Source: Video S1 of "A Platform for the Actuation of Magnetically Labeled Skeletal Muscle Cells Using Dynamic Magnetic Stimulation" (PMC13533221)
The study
The authors build a Helmholtz coil stimulator and make chitosan microspheres loaded with iron oxide nanoparticles, meant to be attached to integrins on C2C12 mouse myoblasts. They test how alternating magnetic fields affect labeled and unlabeled cells.

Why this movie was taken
It belongs to the characterization of the microspheres alone, in a drag test; no cells are present. Dried microspheres were redispersed in 35% (v/v) glycerol/water, and 30 µL was put in a 5 mm channel between two stacks of double-sided tape on a microscope slide. An N45 neodymium magnet (20 mm diameter, 4 mm wide) was set against the channel edge, outside the field of view; the printed label "Magnet placement" and its arrow, pointing to the bottom of the frame, give its side. Single transmitted-light panel in grayscale, 10× objective, no fluorescent marker; the small round objects are the microspheres. Scale bar 200 µm. No clock is printed and the frame interval is not stated.

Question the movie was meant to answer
Do the microspheres respond to a permanent magnet, and if they move, in what direction and how fast?

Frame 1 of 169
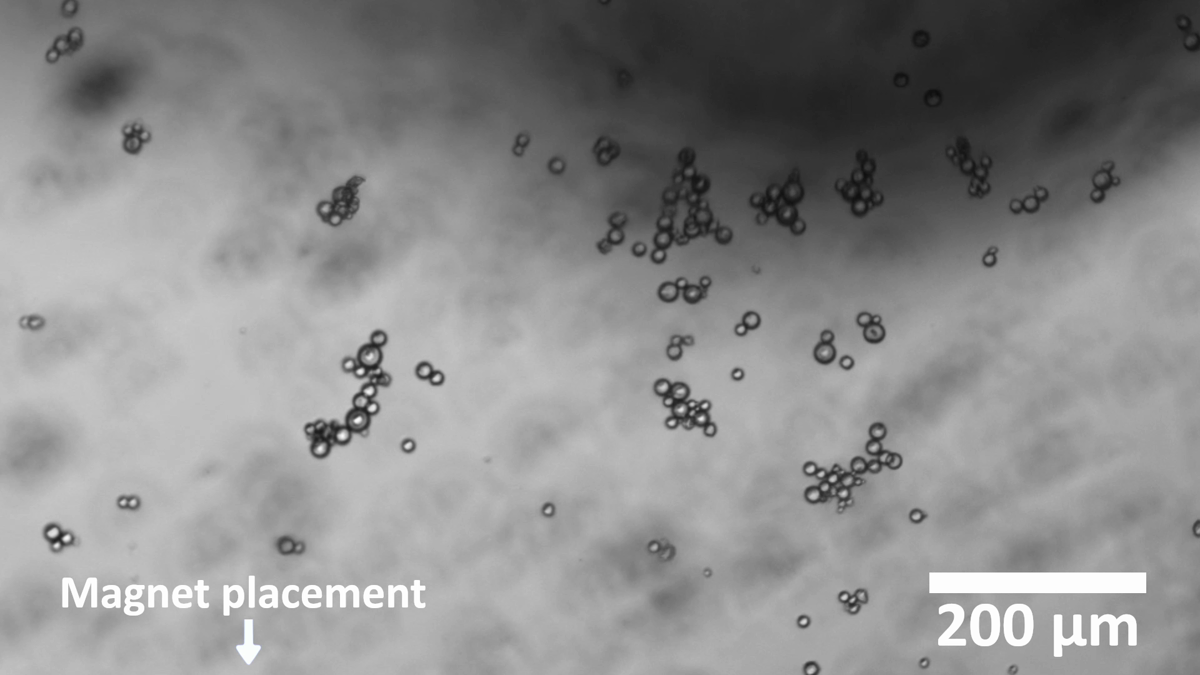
The actors here are chitosan microspheres carrying iron oxide nanoparticles, suspended in glycerol and water with no cells present. They are meant eventually to grip integrins on C2C12 myoblasts, so that a magnetic field can pull on the membrane and the cytoskeleton linked to it. That only works if each sphere carries enough iron oxide to feel a useful force, which this drag test probes. A nearby permanent magnet magnetizes the particles, and its field gradient pulls them toward stronger field. At this scale inertia is negligible, so viscous drag balances the pull almost at once, and a sphere's speed reports the force on it. With equal iron loading, force grows with volume but drag only with radius, so larger spheres and clusters should travel faster.

The spheres range from just under 10 to about 20 µm across. Some are single or paired, but many sit in irregular clumps of a dozen or so, probably stuck together during drying and incompletely redispersed; magnetic attraction between spheres could also contribute. The clumps are not consistently drawn into chains pointing at the magnet, so dipole alignment does not dominate their shape. Several spheres are out of focus and so lie at other depths. One frame cannot show whether they are already moving; directed travel toward the magnet, distinct from Brownian jitter or bulk flow, is the response to look for.

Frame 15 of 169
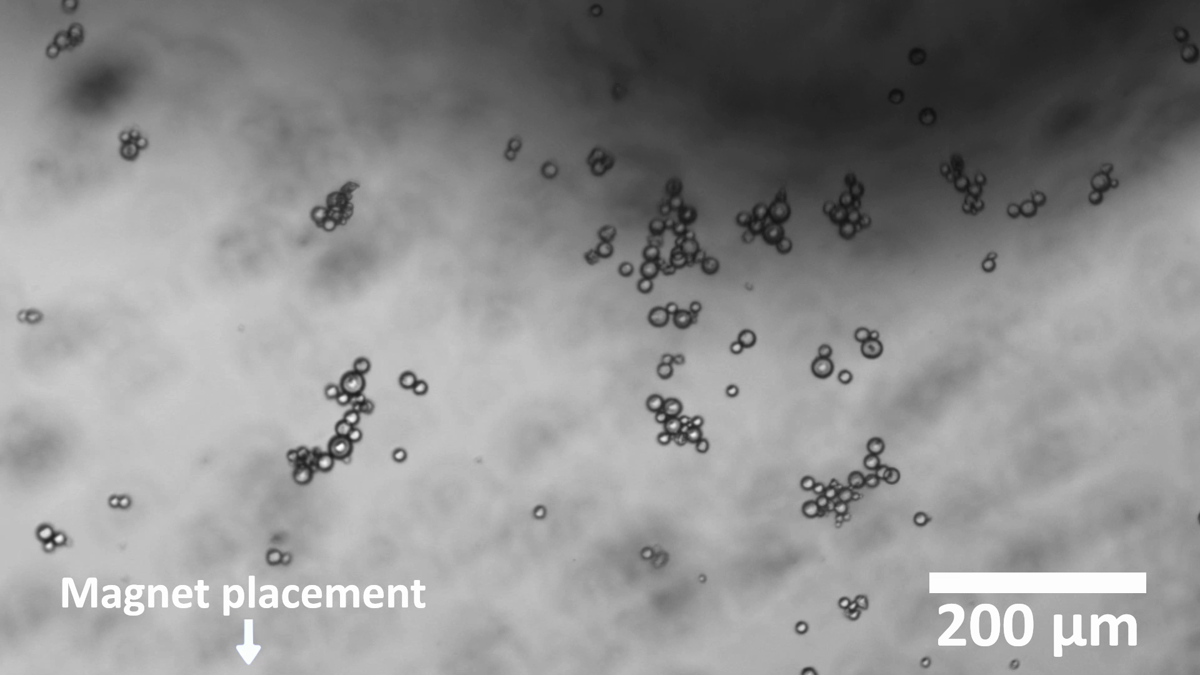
The microspheres are already migrating, and most move toward the magnet, so the iron oxide they carry probably feels a real pull. Neighbouring bodies travel at different speeds and even in opposite directions, which rules out simple stage drift as the cause. The large elongated clump left of centre travels about 29 µm in 14 frames along a slanted path (25 µm magnetward, 16 µm sideways), some 2 µm per frame, at a steady pace and without breaking up, as expected when drag balances force.

Small singles and pairs often lag, in line with larger bodies moving faster, but size is not the whole story: the multi-sphere clump above that one advances only about 5 µm, perhaps because it is closer to a wall or less heavily loaded.

The fluid is probably moving too. Many spheres slide sideways, and a few at the far left edge retreat by up to 6 µm, against the pull. A faint ring-shaped particle about 9 µm across shifts with the central clumps, but it may itself be a small microsphere rather than a tracer of the liquid. Dragged clumps probably entrain liquid, which recirculates, though independent bulk flow is possible. Raw speeds therefore cannot yet be read as magnetic force alone.

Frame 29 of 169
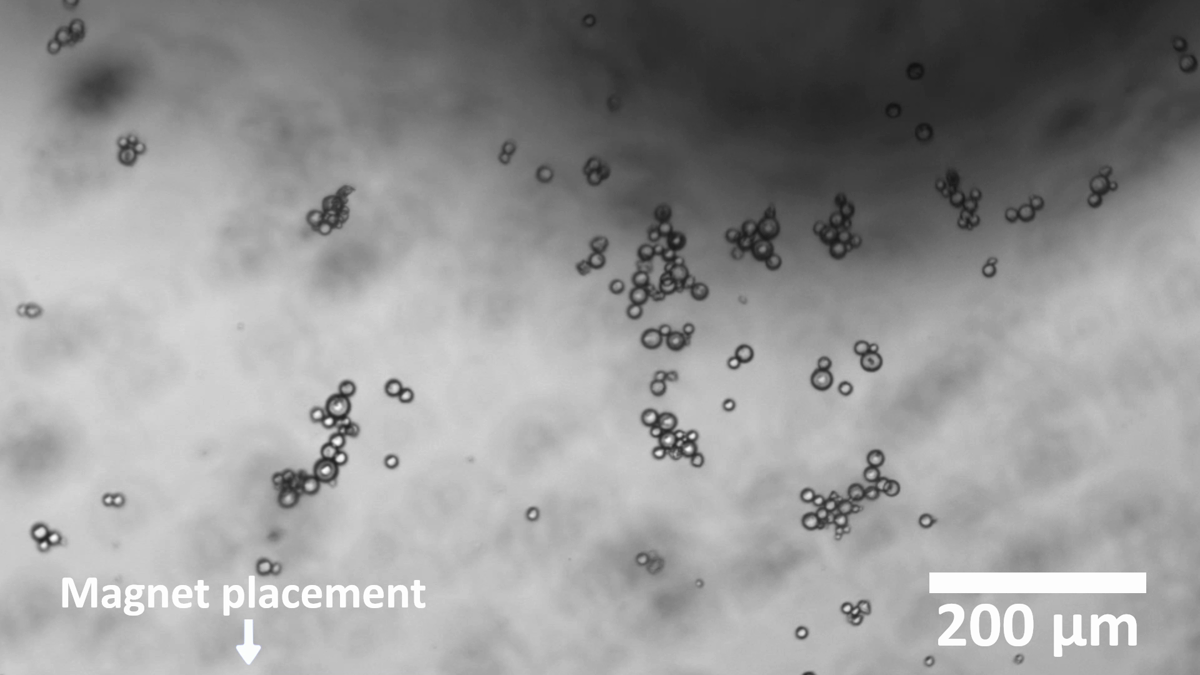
The microspheres keep drifting toward the magnet, but their speeds now look strongly shaped by the liquid they share. The elongated clump covers about 25 µm, close to its earlier pace. The big central cluster advances about as far, while the compact clump ahead of it makes roughly 13 µm, so the cluster closes on it by about 10 µm. The clumps keep their arrangement without obvious rotation or shedding, so their internal contacts outlast the drag.

Size predicts speed less well than I suggested: near the centre right, a large sphere and the small single beside it both advance about 11 µm. A small single to the side of the central column makes about 13 µm, as much as the far larger compact clump. Ahead of the clumps, spheres spread sideways, leftward on the left and slightly rightward on the right, while the far-left pair still retreats. This pattern fits liquid pushed ahead by the clumps, parting and returning along the sides, although a separate background flow remains possible.

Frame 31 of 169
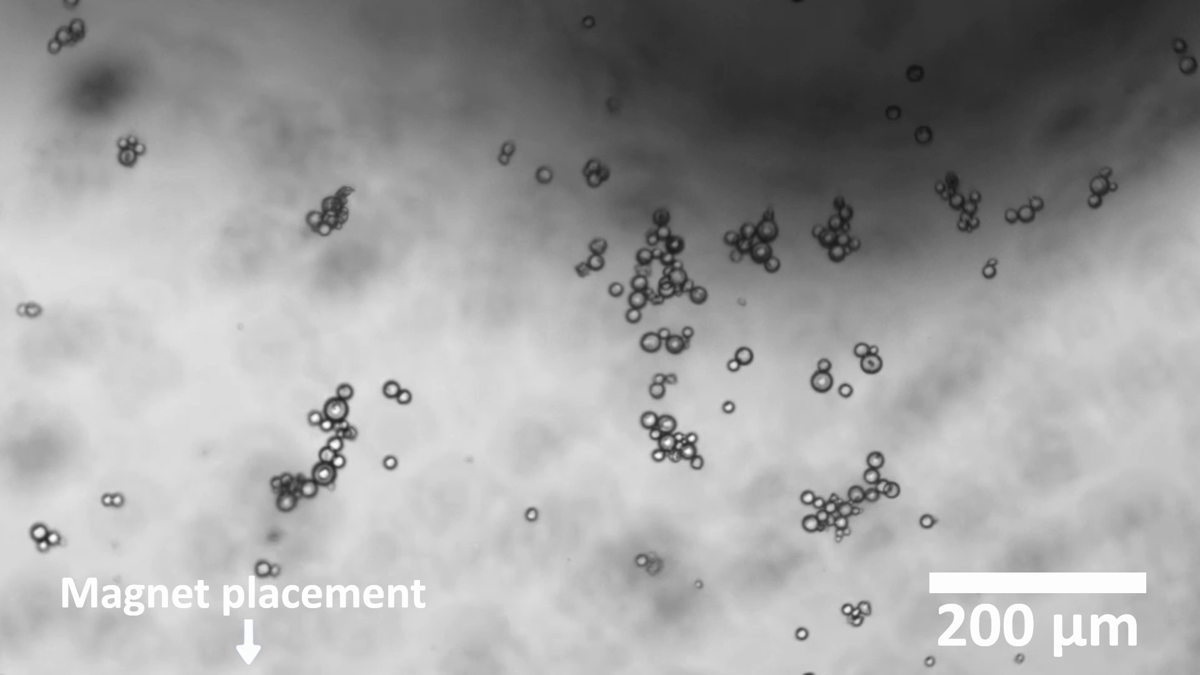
Little changes over these two frames: the microspheres continue the same slow magnetward drift, with no sign of a new response. The elongated clump and the big central cluster each advance roughly 3 µm, or about 1.5 to 2 µm per frame. That matches their earlier pace, as expected if magnetic pull, perhaps with shared flow, stays balanced by drag. The compact clump ahead of the central cluster moves only about 2 µm, so the gap between them is still slowly closing. The multi-sphere clump above the elongated one barely shifts, which again suggests that clump size alone does not set speed; iron loading, distance from a wall and local flow could all contribute.

Another sphere is just entering at the edge opposite the magnet, so particles from outside the view are drifting in too. The far-left pair's motion is too small here to test the return-flow idea.

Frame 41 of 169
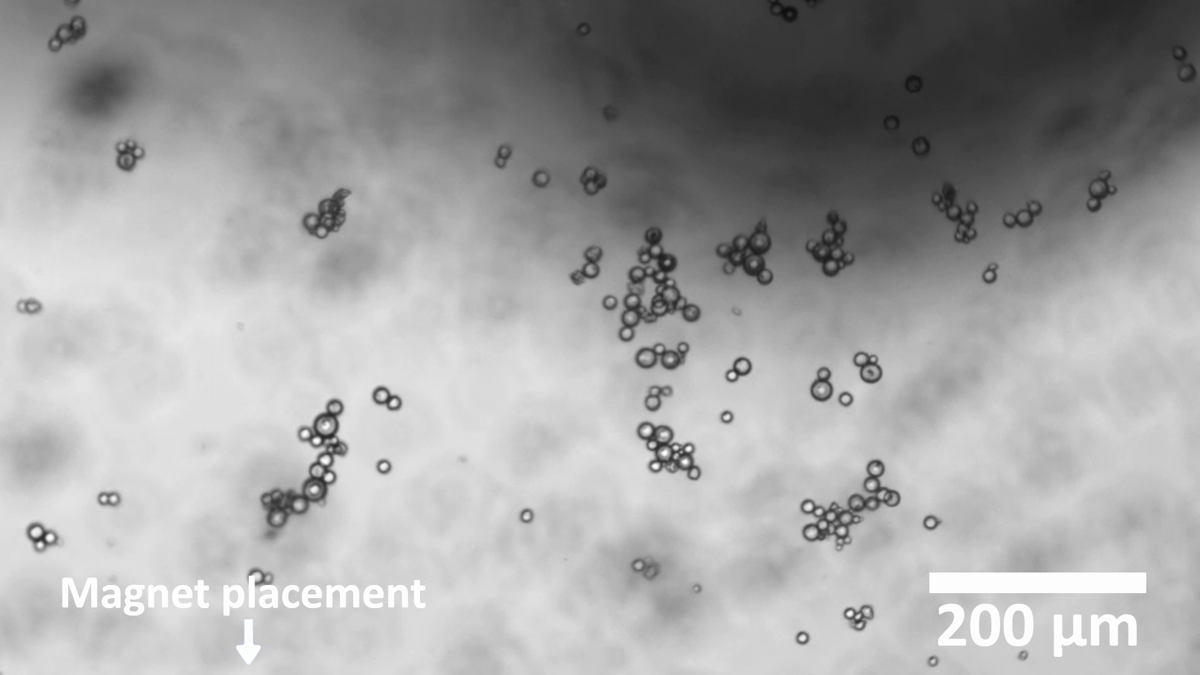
The crowded central column keeps moving toward the magnet and is compressing along its length, since its trailing members are faster than its leading ones. Over these ten frames the big cluster advances about 17 µm, the short row ahead of it about 14 µm, the next small group about 11 µm and the compact clump in front only about 10 µm. Shared flow probably contributes: spheres moving close together shield one another from drag, and the largest cluster carries liquid with it. A faint ring-shaped particle beside the column, about 9 µm across, travels about 9 µm, much like the larger sphere pair near it; it looks like a small microsphere, so its motion may mix pull and flow.

Location again outweighs size. Single spheres near the edge opposite the magnet advance 9 to 10 µm, whereas the multi-sphere clump above the elongated one makes only about 2 µm. The elongated clump covers about 15 µm magnetward while slipping about 9 µm leftward. The far-left pair retreats about 3 µm, which weakly supports return flow.

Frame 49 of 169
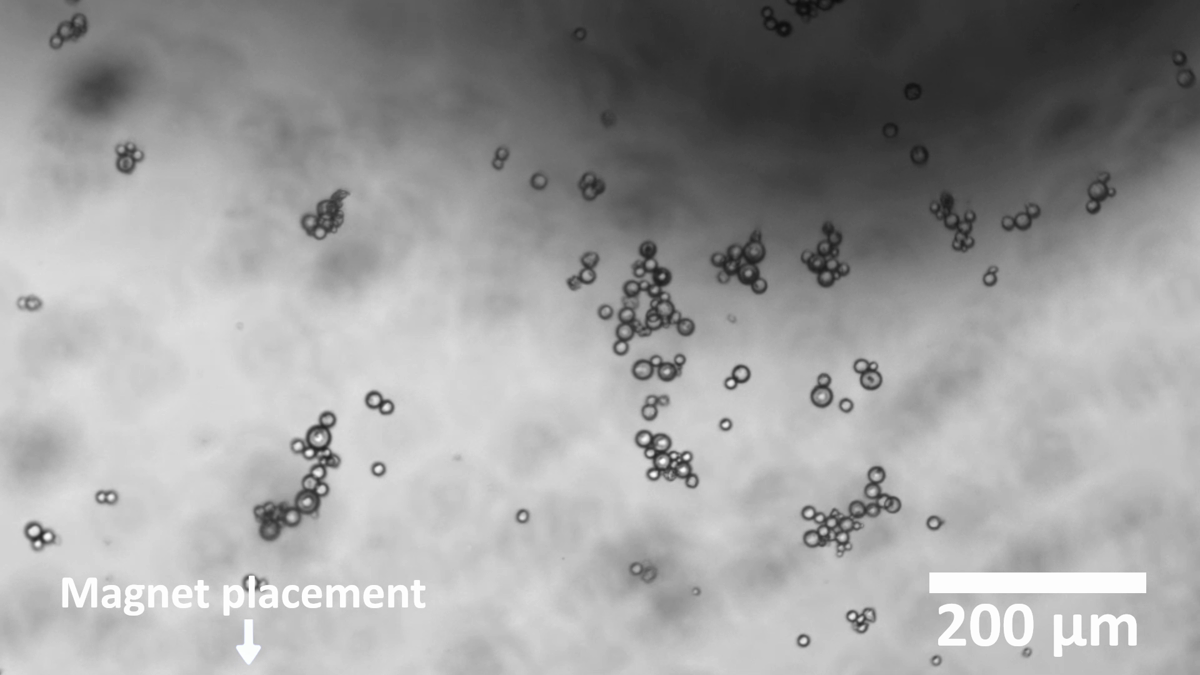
The microspheres keep drifting toward the magnet at an unchanged pace, with the central column still shortening from behind. Over eight frames the big cluster advances about 13 µm, the row ahead 11 µm, the next small group 9 µm and the leading compact clump 8 µm. The magnet is 20 mm wide, so its pull probably differs little across this field of roughly 1 mm, and any difference should favour spheres nearer to it. The slower leaders therefore point to local flow, crowding or walls rather than weaker attraction.

Sideways motion supports this: ahead of the clumps, one single moves about 4 µm leftward and another about 3 µm rightward with almost no advance, as in liquid slowing and spreading. The far-left pair again retreats, by about 3 µm, and the multi-sphere clump above the elongated one stays nearly still, perhaps stuck to or close to a wall. Another large clump is entering from the side opposite the magnet.

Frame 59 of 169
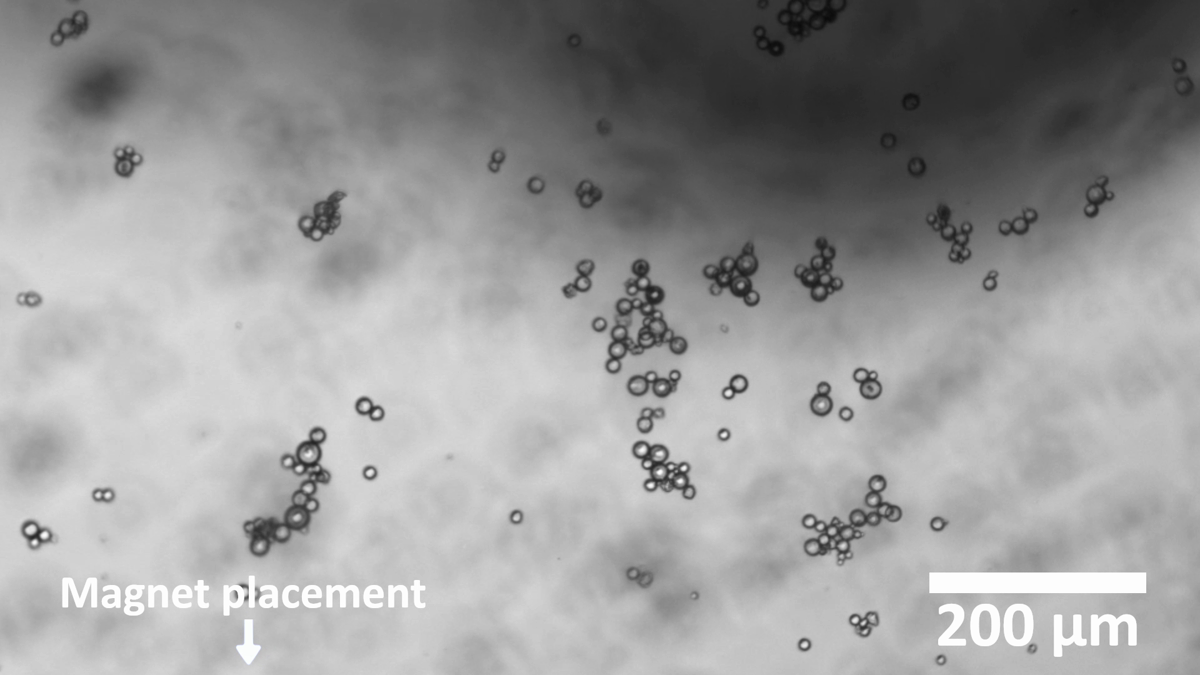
The microspheres keep moving at their earlier pace, and neighbours of the central cluster show how the liquid and the pull combine. Over ten frames the big cluster advances about 17 µm, whereas a faint ring-shaped particle a little to its right, about 9 µm across, moves about 9 µm magnetward and 7 µm leftward. The sphere pair below it advances the same 9 µm but slides only 2 µm leftward, so the sideways drift is local, as if liquid were being drawn in behind the cluster. The particle looks like a small microsphere, so its advance is only an upper guide to how fast the liquid moves there.

Elsewhere the flow opposes the pull. Nearer the magnet, a speck at lower right moves outward and slightly backward, a single left of the column slides about 5 µm leftward without advancing, and the far-left pair retreats about 4 µm. This strengthens the recirculation idea, though it does not reveal what drives it.

The large clump entering opposite the magnet advances about 18 µm, as fast as the central cluster, so distance from the magnet does not slow it.

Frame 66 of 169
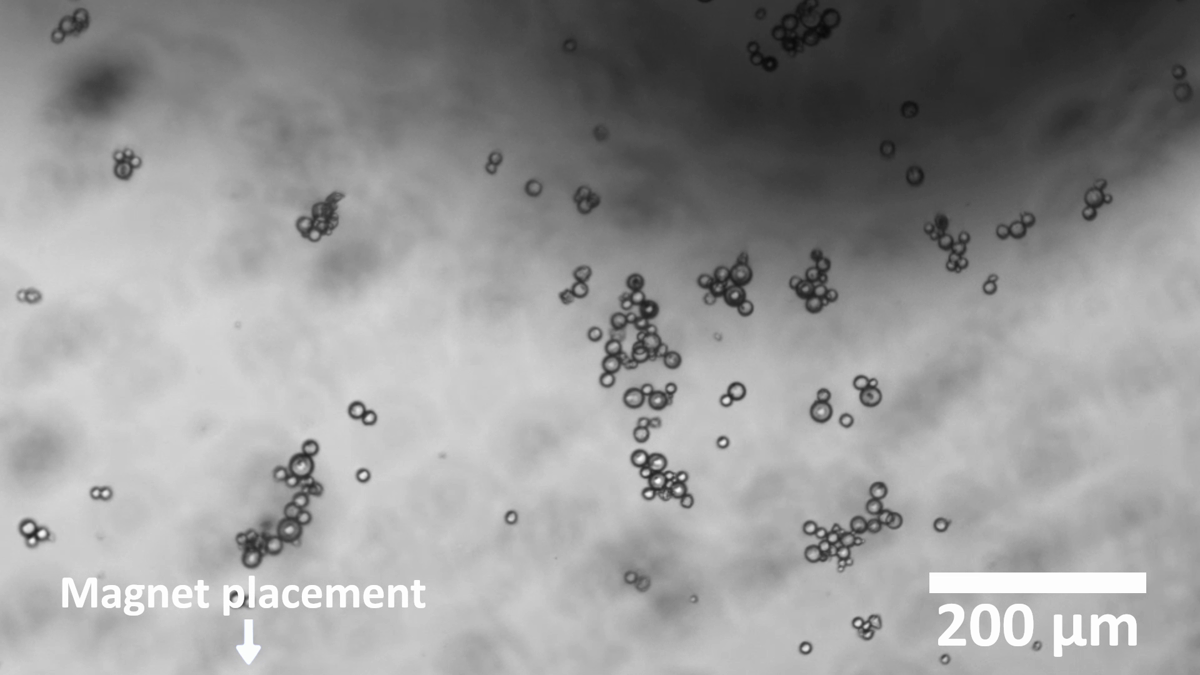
The microspheres keep migrating toward the magnet at nearly the same pace, still set by the balance of magnetic pull, drag and shared flow. Over seven frames the big central cluster advances about 13 µm, and the column goes on shortening from behind: the row ahead of it makes about 12 µm, the next small group 9 µm and the leading compact clump 8 µm. The clump that entered opposite the magnet matches the cluster, at about 14 µm. None of the larger clumps merges or breaks up.

The clearest new clue is a tiny speck between the column and the elongated clump, which slides about 7 µm leftward with no advance. The elongated clump also shifts about 7 µm leftward while advancing 11 µm, so its slanted path probably comes partly from flow. Its leaning shape could add to the slip, since a tilted bead chain is deflected sideways because drag is lower along its length (PMC11020374). The far-left pair retreats about 3 µm, and a lower-right speck moves outward and backward by about 5 and 3 µm. Together these fit liquid moving magnetward in the middle, turning sideways and returning along both flanks, though its driver remains unresolved.

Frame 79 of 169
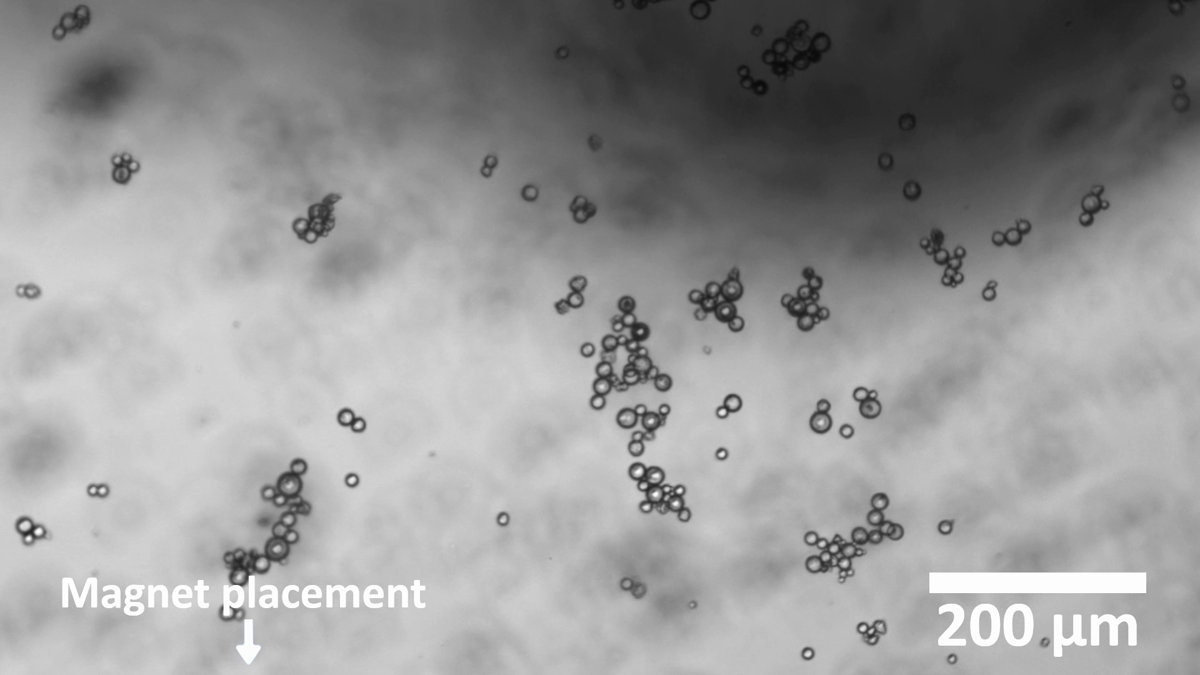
The microspheres are still drifting toward the magnet at a steady pace, the balance of pull, drag and shared flow unchanged. Over 13 frames the big central cluster advances about 21 µm, the row ahead about 18 µm, the small group in front about 13 µm and the leading compact clump about 12 µm. The row has almost caught that small group and may just be touching it, but the group has not yet sped up.

The elongated clump advances about 17 µm and slips 11 µm leftward, while the tiny speck between it and the column slides about 10 µm leftward without advancing. If that speck lacks iron oxide and lies at a similar depth, flow accounts for much of the clump's sideways slip, with its leaning shape a possible help, and magnetic pull for most of its advance.

The multi-sphere clump above it creeps about 3 µm leftward and 1 µm magnetward, so it is not firmly stuck, as I had suggested; wall drag, weak loading or opposing flow fit better. Lower-right specks still move outward, one of them slightly back, consistent with recirculation.

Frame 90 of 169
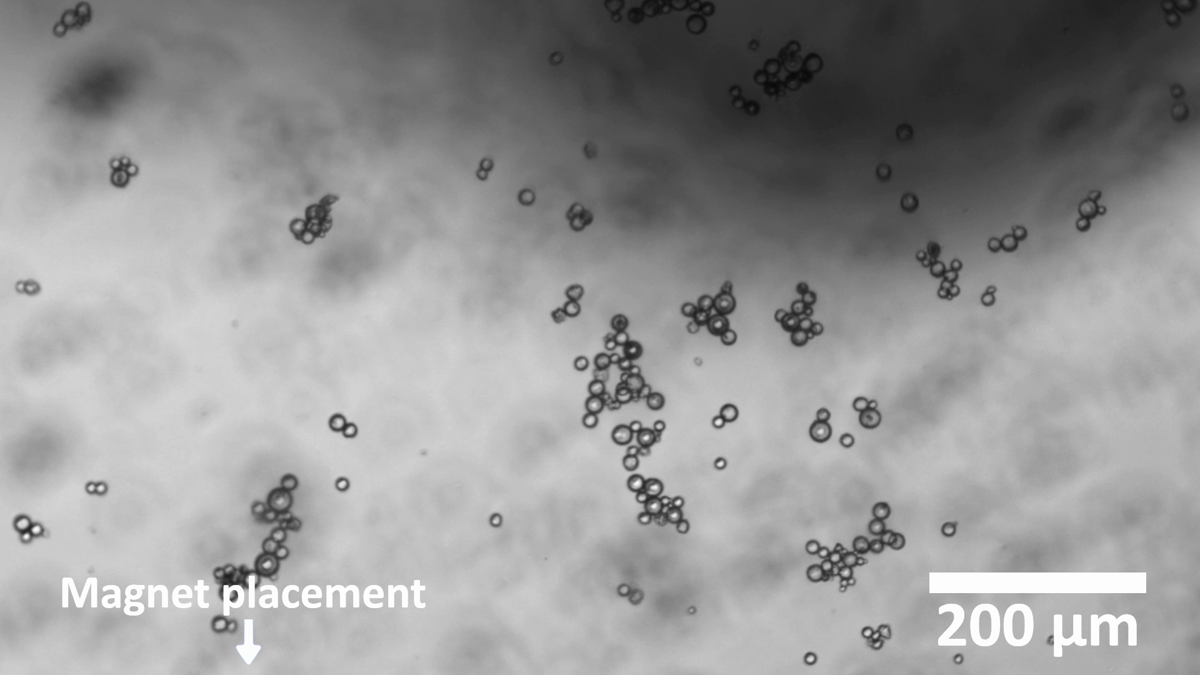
The row of spheres has now caught the small group ahead of it, and the group speeds up to match. Until about frame 84 the group moved at only three quarters of the row's pace; it then quickens by roughly a quarter within a few frames, the gap between them stops shrinking, and over the whole interval they make about 15 and 14 µm. So sudden a change with the row pressed against it suggests that the row pushes the group, directly or through the thin liquid between them. Both still close on the leading compact clump, which makes about 11 µm, while the big central cluster behind advances about 17 µm and the elongated clump about 14 µm. The dense clump far behind is fastest, at about 19 µm, and another multi-sphere clump is entering opposite the magnet.

Flow still bends these paths. On the right, clumps behind the column slide inward as they advance, whereas the clump nearer the magnet drifts slightly outward, as if liquid is drawn in behind the moving crowd and parted ahead of it. The far-left spheres still retreat 2 to 4 µm, but spheres at the upper right edge advance about 8 µm, so my earlier claim of return along both flanks was too broad: on the right, backward motion shows only near the magnet.

